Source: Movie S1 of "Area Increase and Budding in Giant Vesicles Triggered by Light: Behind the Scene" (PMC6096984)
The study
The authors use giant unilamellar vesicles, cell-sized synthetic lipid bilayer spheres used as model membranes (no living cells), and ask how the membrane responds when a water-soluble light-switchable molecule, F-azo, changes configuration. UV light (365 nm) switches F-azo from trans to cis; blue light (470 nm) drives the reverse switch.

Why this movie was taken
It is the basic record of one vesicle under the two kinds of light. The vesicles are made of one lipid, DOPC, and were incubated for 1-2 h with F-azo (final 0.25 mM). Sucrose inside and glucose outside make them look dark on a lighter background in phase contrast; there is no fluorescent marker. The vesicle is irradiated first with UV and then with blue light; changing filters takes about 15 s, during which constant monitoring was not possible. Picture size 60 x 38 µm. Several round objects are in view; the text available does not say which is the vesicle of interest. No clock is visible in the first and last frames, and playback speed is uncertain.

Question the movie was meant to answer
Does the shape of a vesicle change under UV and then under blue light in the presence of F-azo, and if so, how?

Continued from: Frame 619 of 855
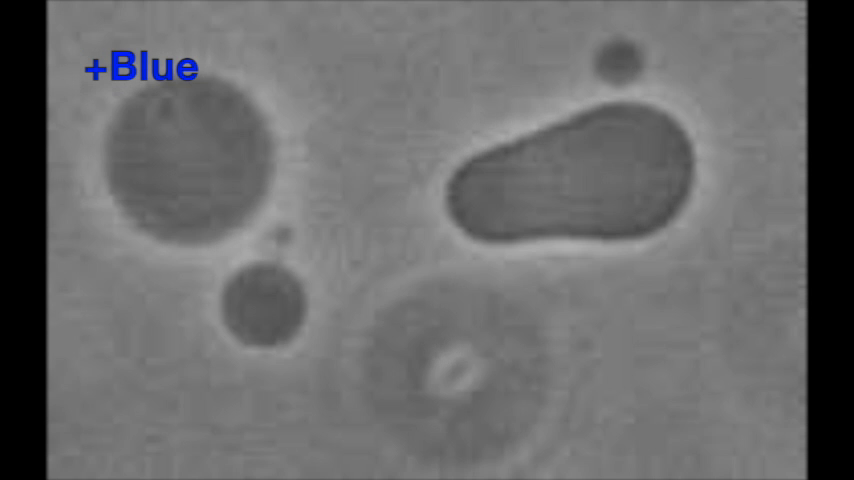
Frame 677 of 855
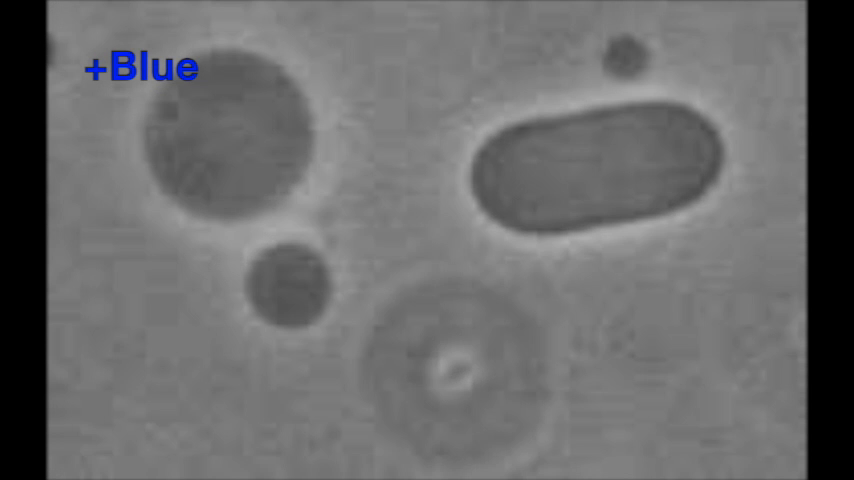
The vesicle completes its move from a lopsided pear to a nearly symmetric capsule, so the former bud can no longer be told from the body. The taper fades mostly in the first third of the interval, then more slowly: the narrow end swells and the wide end slims until both are about 9 µm across, with length still near 20 µm. Sucrose solution has probably evened out between them.

Assuming a round cross-section, this capsule has about the same area and volume as the earlier 12.5 µm body plus its bud. That supports redistribution of the same membrane and contents, without large leakage or area loss. Bending theory predicts an elongated symmetric shape at this area and volume when preferred curvature is weak, consistent with F-azo mostly returning to trans.

The faint hollow on one flank disappears and a shallow one appears opposite, so the bend was probably thermal undulation. Roughly a tenth more area than a sphere would need remains, so the near-spherical starting shape is not restored. Focused neighbours stay round.

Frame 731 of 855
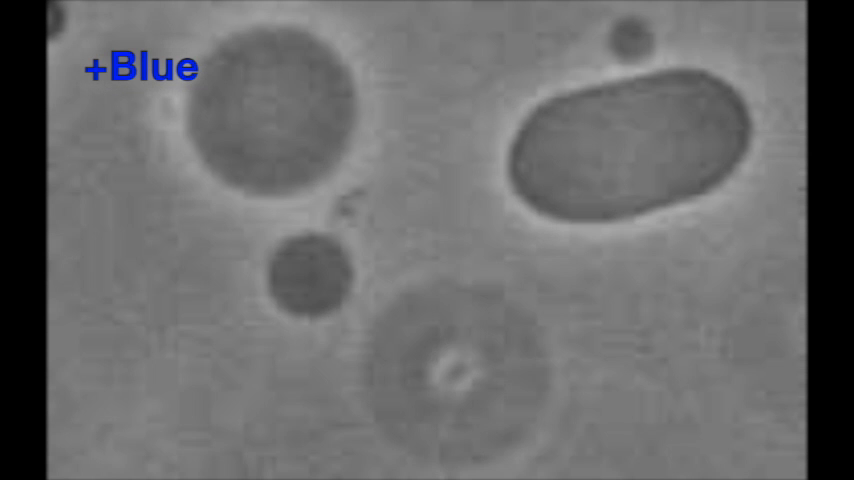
The vesicle changes from a slender capsule to a stouter one, the first sign under blue light that this shape is itself relaxing. Its width grows gradually from about 9 to 10 µm while its length shortens only from about 20 to 19.5 µm; the shallow flank hollow fills, and the two ends stay alike.

At fixed volume, a round-sectioned capsule that shortened this little should widen by only a few tenths of a micrometre. The measured widening is larger, so the vesicle may be flattening with its broader face toward us. My last note's round cross-section is therefore less safe. Losing outward preferred curvature would not flatten it by itself: at this area and volume, theory favours an elongated shape even with no preferred curvature (PMC7021675). Flattening would need the preference to turn slightly inward, or gravity pressing the dense, sucrose-filled vesicle toward a surface. Water entry could also widen the vesicle, but the focused neighbours keep their size and roundness, giving no sign of general swelling. Edge and focus errors could inflate the difference, and depth is unseen; the centre pales a little, but so does that of the large round neighbour.

The rim stays dark, so there is no sign of rupture. The outline remains far from circular.

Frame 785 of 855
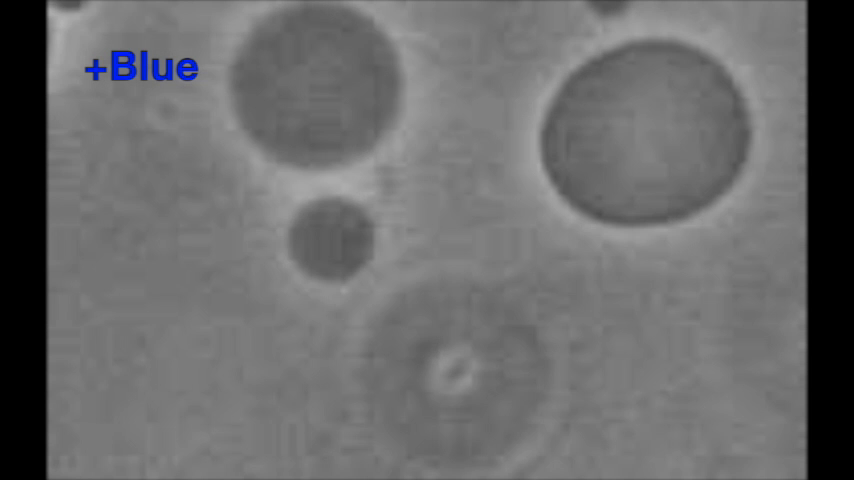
The vesicle changes from an elongated capsule toward a disc, probably lying with its broad face toward us. It shortens from about 19.5 to 16.5 µm and widens from about 10 to 14.3 µm, slowly at first and then steadily. Tilting a fixed shape would not readily do both.

If it were still round in cross-section, its volume would have to rise by about half and its area by a fifth, far beyond what a bilayer can stretch. A disc about 10 µm thick would keep nearly the same area and volume. Its centre is now as pale as the medium while a round neighbour over 12 µm across stays darker in the middle, which fits a thinner body, although depth is unseen. The switch could mean that preferred curvature has drifted slightly inward, probably as F-azo keeps returning to trans, or that gravity tips the balance; gravity-flattened vesicles lie flat and look circular from above (PMC10625111).

The starting vesicle, a circle about 15 µm across with a similarly pale centre, may therefore also have been a disc seen face-on, which would explain its apparent shrinkage under UV. Focused neighbours stay round and the same size, arguing against general swelling.

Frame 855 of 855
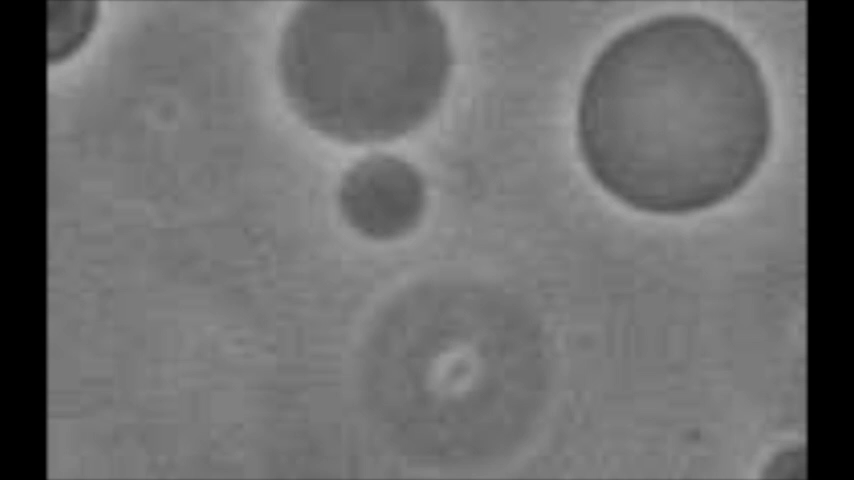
The vesicle finishes its return to the circular outline it had before UV, closing the cycle from body-and-bud to pear, capsule and probable disc. Its length shrinks from about 16.5 to 15 µm and its width grows slightly until they match. Most of this happens in the first third of the interval; afterwards the long axis wanders by only a few percent, like thermal undulation of slightly slack membrane.

A true 15 µm sphere would need roughly a fifth or more area than the capsule had, whereas a disc about 9-10 µm thick would not. The paler centre persists, again fitting a disc. Sucrose-filled vesicles are denser than the glucose outside and tend to sink, so a disc could rest broad face down.

The initial shape, as seen in projection, therefore looks restored, probably through F-azo returning to trans, with membrane and contents retained. The focused neighbours stay round, so spare area may decide which vesicles respond. Without an F-azo-free control, this movie alone cannot exclude direct light or heating effects.

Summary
A GUV (giant vesicle) is a closed, fluid DOPC bilayer whose shape depends on membrane area, trapped volume and preferred curvature. F-azo probably sits partly in the membrane, where its light-switched form could alter area and outward curvature. No clock is visible, so times are frame numbers; camera images repeat in the UV part but not in the blue part, so frame counts should not be used to compare the speed of the two responses. The vesicle starts with a circular outline about 15 µm across (frame 1). Under UV it becomes long and floppy, then a pear whose narrow end pinches into a bud within one camera step (81-83), then a near-sphere about 12 µm across joined to a bud of about 4 µm by a thin neck (131). This form survives the probable filter change (133). Under blue light, the beaded link reorganises (241-389), bead and bud merge (417-443), and the projection rounds into one bud (by 463-477). The neck opens (521-559), giving a pear (591), a capsule (677), a probable disc (785) and finally a circular outline again (855). The rim stays dark throughout, so contents were largely retained, and sucrose solution probably moved between compartments through the opened necks.

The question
Yes, for this vesicle. During UV it elongates and buds outward (frames 1-131). Under blue light the bud is reabsorbed through an opening neck (477, 559, 591), and the circular outline returns (855). The movie answers clearly that the shape changes and that the projected shape recovers. It answers only partly why. One vesicle, no F-azo-free control and no readout of F-azo's configuration mean that direct light or heating effects remain possible; in another study, vesicles of a related lipid without azobenzene did not respond to 365 nm light (PMC10625111), which makes a direct UV effect less likely but is no substitute for the control. Depth is unseen, so recovery of the full three-dimensional shape is inferred. The filter gap is unobserved, and the blue label fades out over the last ten or so frames, so whether illumination continued to the end is unknown.

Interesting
1. The starting and final vesicle may be a disc rather than a sphere. Body plus bud seems to hold too little area and volume for a 15 µm sphere, and the centre is as pale as the medium in both circular states. If so, light may mainly redistribute existing spare membrane. Theory favours an elongated shape at this area and volume when preferred curvature is zero (PMC7021675), so a disc would need a slight inward preference or gravity. Moderately sure; confocal stacks with a membrane dye would test it.

2. The neck seems to be a bottleneck: it stays narrow long into blue light, then opens, with fluctuations, to nearly 3 µm within about 40 frames (521-559). This could mean that preferred curvature must fall below a threshold, about 0.3 per micrometre for these two spheres. The sequence is clear, but the cause is a guess. Varying blue intensity, and measuring sucrose-compartment exchange by bleaching an enclosed dye, would test it.

3. The focused neighbours stay round under blue light while this vesicle transforms. Spare area may decide which vesicles respond, but apart from one small vesicle their UV history is unseen, and the large out-of-focus object never drifts and is not a useful comparison, so I am unsure. Micropipettes could set tension or excess area before illumination, with and without F-azo.

